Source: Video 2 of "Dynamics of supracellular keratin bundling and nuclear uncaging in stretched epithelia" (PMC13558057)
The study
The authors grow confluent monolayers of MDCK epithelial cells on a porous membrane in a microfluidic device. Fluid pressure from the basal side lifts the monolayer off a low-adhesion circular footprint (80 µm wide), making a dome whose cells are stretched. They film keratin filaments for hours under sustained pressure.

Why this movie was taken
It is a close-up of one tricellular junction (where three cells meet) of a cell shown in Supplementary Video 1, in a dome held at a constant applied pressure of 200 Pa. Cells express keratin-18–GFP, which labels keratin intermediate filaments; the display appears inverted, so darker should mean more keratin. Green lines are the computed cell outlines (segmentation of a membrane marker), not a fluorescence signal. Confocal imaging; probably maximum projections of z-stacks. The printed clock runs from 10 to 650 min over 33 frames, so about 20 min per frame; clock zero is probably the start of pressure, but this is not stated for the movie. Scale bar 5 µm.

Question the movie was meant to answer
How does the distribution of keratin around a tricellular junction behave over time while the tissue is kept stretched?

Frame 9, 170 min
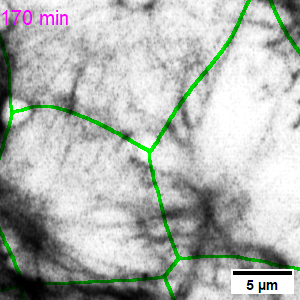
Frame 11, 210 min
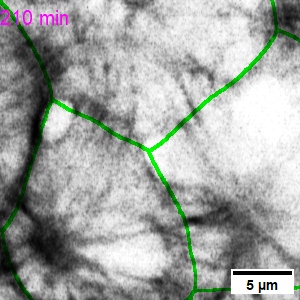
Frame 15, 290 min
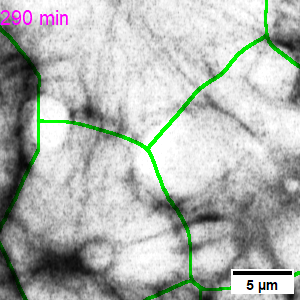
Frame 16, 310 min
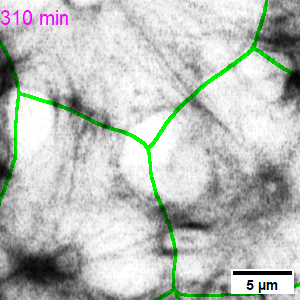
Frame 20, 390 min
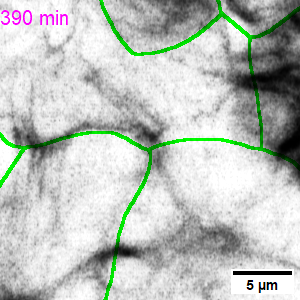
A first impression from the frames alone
Several vertices of the stretched cells lose keratin at different times, while keratin strands concentrate on the bicellular borders between them. Seen: a keratin-free space grows at the upper-left vertex from about 130-150 min and at the central vertex from about 170-310 min. Pale pockets also flank the upper-right vertex at about 430-510 min. Over the same period strands and dense foci collect part-way along the borders. The onsets are staggered, so a single field-wide focus or bleaching change explains this poorly. Inference: corners may empty because filaments anchored along borders are drawn into a star of bundles, so load passes around the vertices where membrane tension would be expected to focus. A real opening between cells remains possible. This is the movie's main result, and its extension to neighbouring vertices strengthens it.

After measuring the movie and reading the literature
Stretched cells empty their corners of keratin
In one sheet of epithelial cells kept stretched for hours, five of six tracked corners where three cells meet lost most of their keratin filaments while the borders between them kept more, at least until about six hours; this is the published main result of the source paper.

The tests that would settle the wider claim cannot be run here: no unstretched cells, no second dome, no membrane or junction z-stacks, no dye and no force measurement. What follows is one dome.

Within it, corners do lose keratin. Five of six tracked vertices became at least three-quarters empty within 2 µm at some point; the lower-left never passed 0.47. At the central junction, keratin falls from 92 to 8 display units between 10 and 310 min and the empty patch grows from 3.7 µm2 at 170 min to 52 µm2 at 310 min. Timing differs, but less than the first reader suggested: lower-right first exceeds half empty at 90 min, central, upper-left and right all at 270 min, and upper-right at 350 min.

A control with the same disc on border points shows that this is not just global fading, at first. Vertices were emptier than borders in 18 of 19 frames up to 370 min, and by 0.39 against 0.11 at 270-370 min. Then the specificity weakens: it reverses at 390 min and is only 0.43 against 0.33, then 0.28 against 0.23, later. Border keratin near the central vertex also falls rather than rises, the field dims, and the upper-right corner refills by 570 min. So strands concentrate on borders only in a relative sense and mainly before 390 min, although strands crossing borders remain visible by eye.

The best explanation is the published one: under sustained stretch, keratin gathers into a star of bundles that cross the borders, and corners empty first. The source abstract says so, the Fig. 2d-g legend reports 13 zones, and this movie is captioned as growth of a depleted zone. The clearing is seen here; filament movement as its cause was not tracked, and load passing around corners is untested. The paper argues against real openings from continuous actin and junctions in fixed domes.

Videos 1 and 4 show the same cells, so neither is an independent repeat. Main figures were unavailable as images; the two supplementary figures do not show this junction.

Two details were not found in the passages read. The right-hand cell clears first at the central junction (n = 1). At 390 min the central zone vanishes for one frame, without a drop in projected cell area; a misplaced outline is as likely as a refill. The finding is therefore ordinary for this paper: its stated main result.

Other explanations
1. Field-wide focus, bleaching or display change alone: the field does dim (median 90 to 34-52), but up to 370 min the same disc finds vertices emptier than borders in 18 of 19 frames. It could contribute to late emptying. About 3% as the sole cause.
2. Real openings between cells: at the central vertex clearing begins in one cell only, and the paper states that actin and junctions stay continuous, citing fixed spontaneous domes. No dye, membrane or junction channel can be tested here; transient leaks are mentioned in the paper. About 3%.
3. Keratin moved out of the projected planes: z-stacks were taken at 0.5 µm steps, but the projection of this movie is not stated and no z-data are available. About 2%.
4. Misplaced outlines: possible for 390 min, where outline and keratin relations change in one frame; elsewhere the pale zones are visible independently of the outline. About 1% for the whole finding.
5. Pale nuclear or thin regions reaching a corner: the right-hand cell was already pale inside before the central vertex cleared, and the lower-right cell count may include this. About 1%.

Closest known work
PMC13558057 (source; opened) is the nearest: the same phenomenon in the same dome, with n = 13 zones. What is left as new: nothing in the main claim; only two n = 1 details not found in the passages read (order in which the three cells of one junction clear; one-frame disappearance of a zone).
PMC11525174 (opened, keyword passages): stretched suspended MDCK monolayers with K18-GFP; keratin network aligns with strain on fast ramps; no tricellular depletion in those passages.
PMC10182030 (opened, keyword passages): thick cytoplasmic keratin bundles with altered contractility in keratinocytes; no vertex clearing in those passages.
PMC8979588 (opened, keyword passages): 3D keratin networks including MDCK; no stretch-induced corner depletion in those passages.

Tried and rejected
Splitting the central vertex by cell in Video 1 failed because outline regions merged; redone inside a local disc in the main movie. First cell areas leaked across outlines; redone with a lower threshold. Automatic vertex detection finds some false vertices, e.g. on text, scale bar or broken lines, which blurs the pooled values in checks, although a check excluded the image margins. Not possible with these files: unstretched controls, other domes, membrane, ZO-1 or desmoplakin z-stacks, dye, force. Searches for earlier reports of tricellular keratin depletion returned only the source paper.

